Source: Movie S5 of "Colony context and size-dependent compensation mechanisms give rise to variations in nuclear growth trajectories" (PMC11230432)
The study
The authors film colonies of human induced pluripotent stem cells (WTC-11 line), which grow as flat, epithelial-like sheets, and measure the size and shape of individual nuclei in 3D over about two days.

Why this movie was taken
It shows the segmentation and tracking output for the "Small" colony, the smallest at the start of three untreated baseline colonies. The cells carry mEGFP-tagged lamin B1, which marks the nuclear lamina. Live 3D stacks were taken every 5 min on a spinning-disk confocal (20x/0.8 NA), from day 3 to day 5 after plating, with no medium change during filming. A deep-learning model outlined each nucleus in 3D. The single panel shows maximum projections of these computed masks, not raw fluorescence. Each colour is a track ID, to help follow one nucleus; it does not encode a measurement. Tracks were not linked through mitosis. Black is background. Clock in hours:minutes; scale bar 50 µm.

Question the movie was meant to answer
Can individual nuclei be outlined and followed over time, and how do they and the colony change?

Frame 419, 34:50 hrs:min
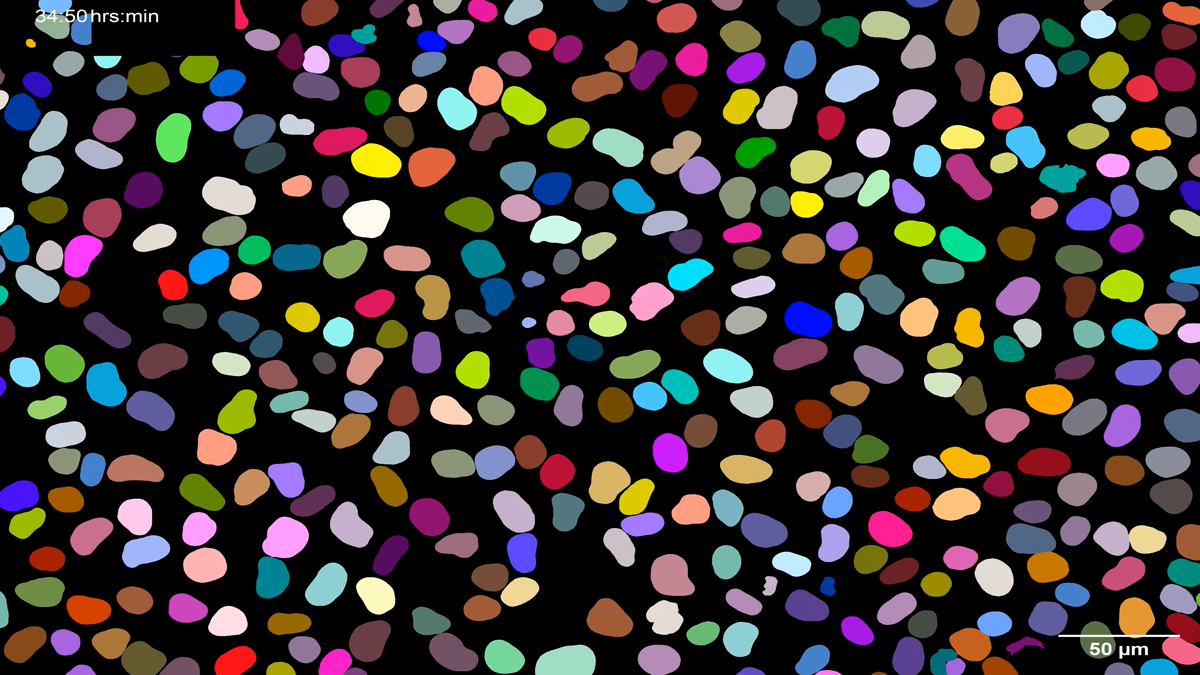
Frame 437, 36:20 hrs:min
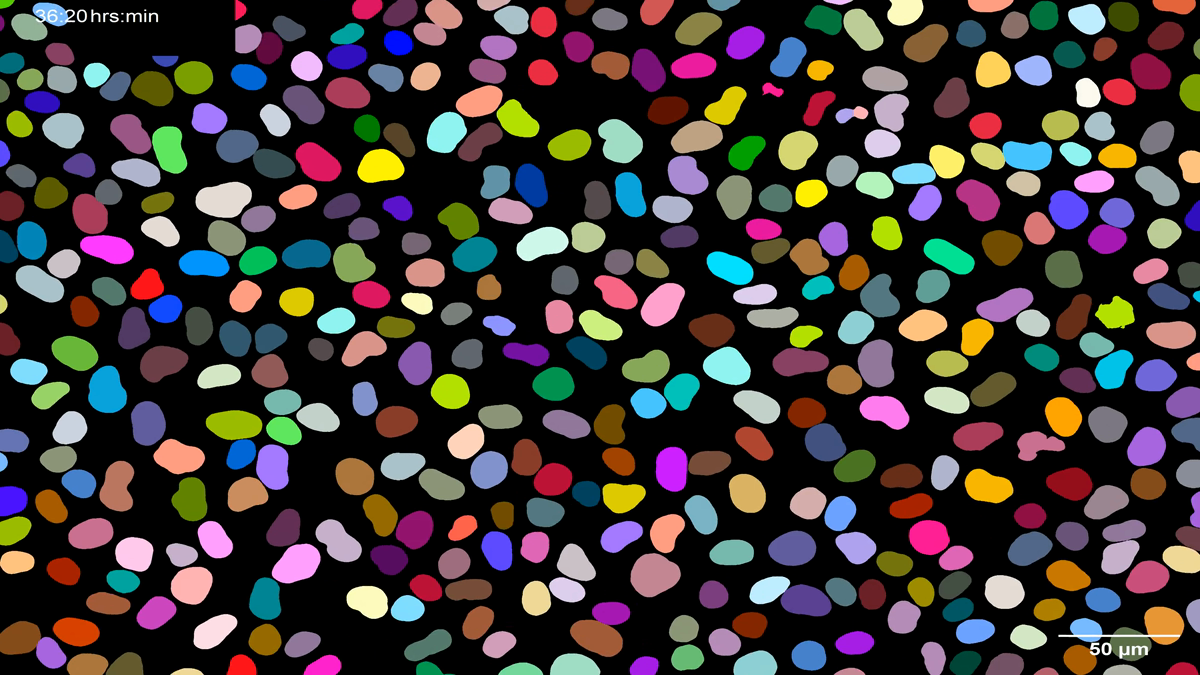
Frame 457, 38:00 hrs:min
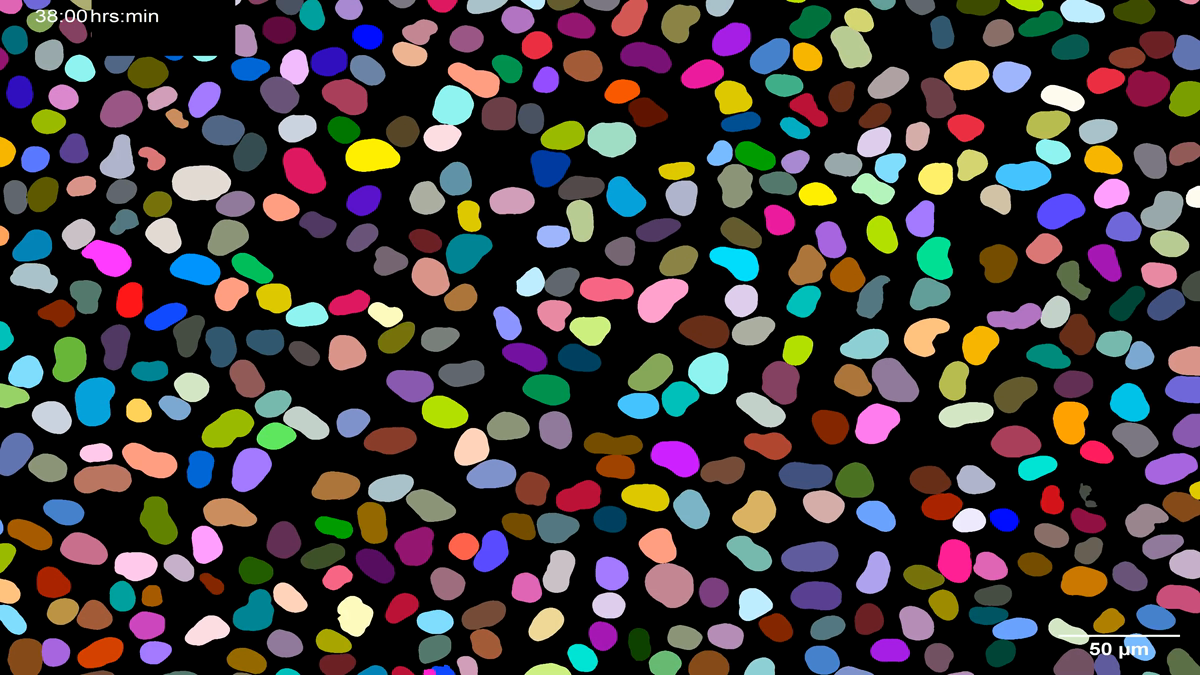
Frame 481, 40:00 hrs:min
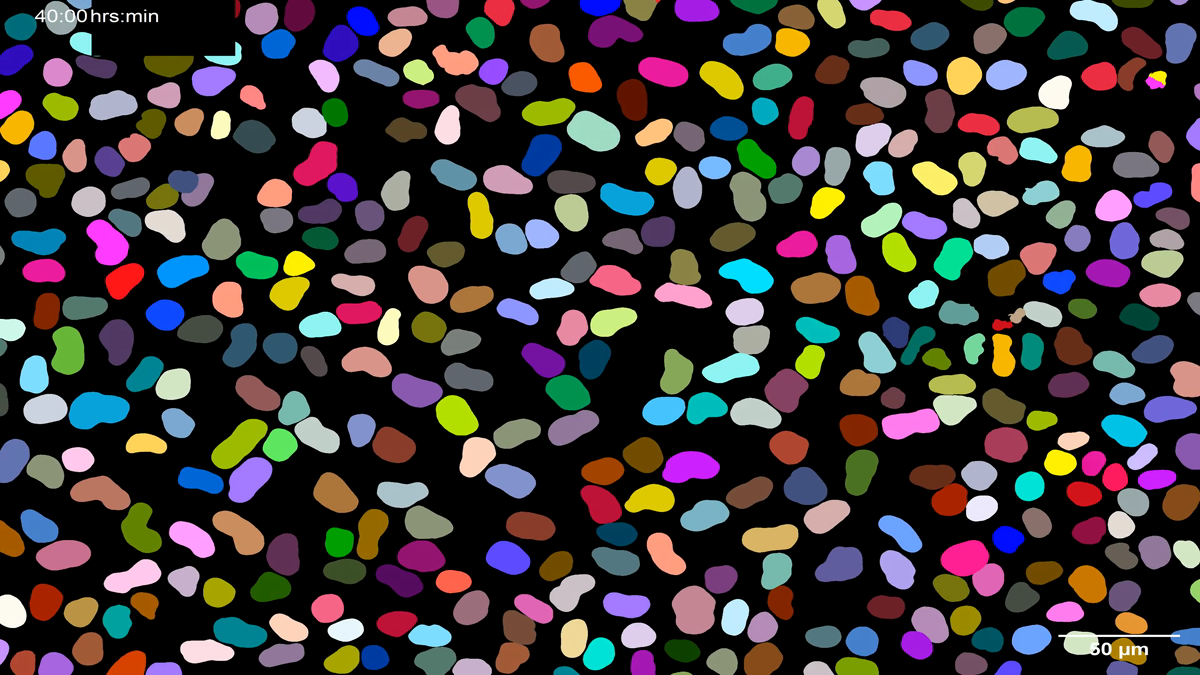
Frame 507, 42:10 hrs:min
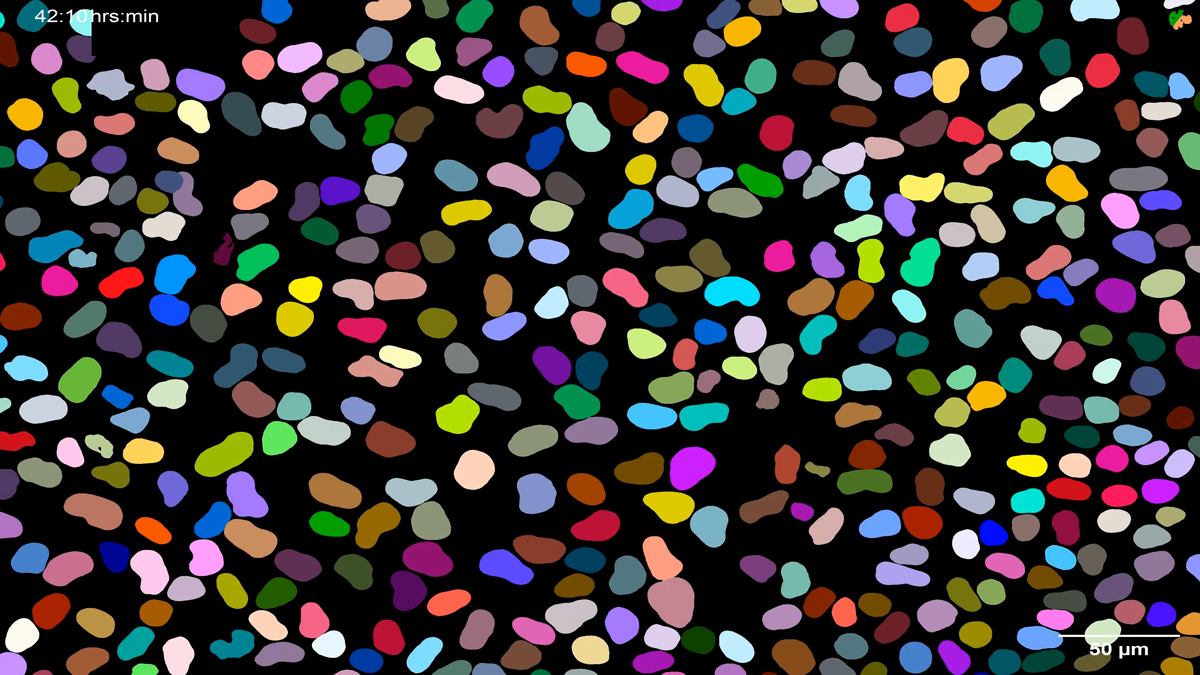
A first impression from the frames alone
Giant-cell sisters look normal for about 5 h, then collapse almost together. Seen, per the notes: both sisters re-form smooth nuclei at 35:10–35:15 about 30 µm apart, remain smooth at 40:30, both crumple at 40:35–40:50 and are gone by about 41:00, with no new pairs. The paired raw lamin shows angular clumping and brightfield shows dark granules, unlike mitosis. Established: sisters often share death timing because they inherit similar protein levels, and abnormal mitosis can trigger delayed death. Inference: an inherited state, such as mitotic-stress or p53 signalling, may have set a common countdown. With one pair, shared local conditions or chance cannot be excluded.

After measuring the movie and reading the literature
Sisters of a giant cell die together
In an untreated human stem-cell colony, a cell that grew for about 32 hours and took 85 minutes to divide left two smooth daughter nuclei that collapsed in the same five-minute interval some five hours later; a few other sister pairs also died close together, but most sisters did not.

Two things first. The test that would settle the mechanism, a membrane, caspase or p53 marker, cannot be run on these movies. And the test of one against two contraction centres did not separate them.

The event itself is real, in one pair. A nucleus followed for 32.6 h grew to about twice the usual projected area, then spent 85 min without a lamin shell, where a typical division here takes about 35 min. Two nuclei re-formed at 35:10, about 31 µm apart once the movie's vertical squash is corrected, drifted to 57 µm and came back to 42 µm. For five hours both looked smooth. At 40:35 both distorted in the same frame; ten minutes later the raw lamin was bright fragments, with dark granules and no offspring. Division, focus loss and failed segmentation are ruled out; this is the death phenotype the authors describe.

It is not wholly alone. In the Small colony 4 of 7 automated both-dead sister pairs ended within 10 min, but raw frames put one of the four about 20 min apart. The sister died within 10 min for 8 of 27 young dead daughters (those same 4 pairs), against 1 of 386 neighbour comparisons. The Large colony adds about three pairs judged in masks only, out of 33 candidates; Medium adds none that survive raw inspection.

Does the giant's abnormal cycle explain it? For the death of this pair, probably. For synchrony in general, the counts speak against: other near-synchronous pairs came from mothers with ordinary 14-17 h cycles; both daughters died after only 2 of 4 long-cycle mothers in Small and 0 of 6 in Medium, though several were cut off by the movie's end; and one pair after an 80 min mitosis ended 65 min apart.

The collapse looks like one contraction towards a nucleus-free point between the sisters. One binucleate or bridged cell would make the timing trivial. Against it, the mitotic haze had split into two lobes, 57 µm is far for one cell, and two of the three other Small pairs do not show a shared centre.

The paper reports the main biology: of 42 overgrown nuclei that divided, 21 had daughters that died. In the passages and Fig. S6 that I read it does not time or pair those deaths; I did not view its main figures. The nearest opened paper, PMC6299096, finds correlated sister death times in drug-treated cancer cells. What is left is one clear case, and a handful of weaker ones, in untreated stem cells.

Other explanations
1) One binucleate or still-bridged cell, hence one death (about 30%). The deciding test, a membrane or midbody marker, cannot be run. For: one inward field between the nuclei (R2 0.78 at the midpoint, 0.70 and 0.66 on either nucleus); sisters move together; the gap is nucleus-free. Against: a two-centre model fits equally at 487-488 (0.77) and slightly better at 487-489 (0.73 against 0.71); the best free centre is about 12 µm from the midpoint; the mitotic lamin haze is already two lobes at frame 422; 57 µm is far for one cell. In pair 2 the two-centre model is slightly better (0.78 against 0.76) and the one nucleus measured moved 1.0 µm away, although by eye in raw the two draw together. In pairs 1 and 3 one nucleus fits as well as or better than the midpoint (0.42 against 0.30; 0.52 against 0.49).
2) One death triggers the other (about 15%). For: sequential foci in pair 3. Against: both giant sisters distort in the same frame, and equally pulled neighbours survive.
3) Chance or local toxicity (about 10%). Against: 1 of 386 neighbour comparisons; deformed neighbours recover. For: only one pair this clear, and noisy automated counts.
4) Lost segmentation, focus or a division (under 3%). Against: raw fragments, granules, no offspring.

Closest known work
PMC6299096 (opened, nearest): HCT116 colon-cancer lineages under cisplatin; sister times to death correlate, rho about 0.64 over 93 pairs, and per its abstract sister fates do not arise from proximity. Same: sisters share death timing. Differs: drug-treated cancer cells, a correlation rather than collapse in one 5-min frame, no giant mothers. Left as new: near-synchronous collapse of sister nuclei in untreated stem-cell colonies, in one very clear pair and a handful of others.
PMC11230432 (source, opened): same cells; daughters of overgrown mothers die, long mitosis cited; in what I read, no timing or sister synchrony.
PMC6411485 (abstract only): human pluripotent stem cells make frequent mitotic errors, and prometaphase arrest gives rapid apoptosis; differs, as this pair died about 5 h after division.
PMC4946878 and PMC11957010 (abstracts only): prolonged mitosis leads to a p53 response through 53BP1/USP28; induced delays, other cell types.
PMC4506520 (abstract only): p53-mediated post-mitotic apoptosis after missegregation.

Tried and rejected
Uniform scaling or a centre-crop of Movie S5 failed to register with raw; a vertical squash fixed it. Automated sister-death pairs included false ones near the clock box and field edges; these were masked. Medium's two near-synchronous candidates were rejected in raw: in one the supposed sister entered mitosis, the other was unclear. Four of seven Large candidates within 10 min and others were not convincing or not checked. Optical-flow divergence minima were noisy and did not locate the sink. One against two contraction centres could not be separated. Not done: single-death controls for the contraction centre, recalculating the permutation test with only visually verified pairs, and fates after the other very long mitoses. The Small height movie (S10) was opened but not measured.

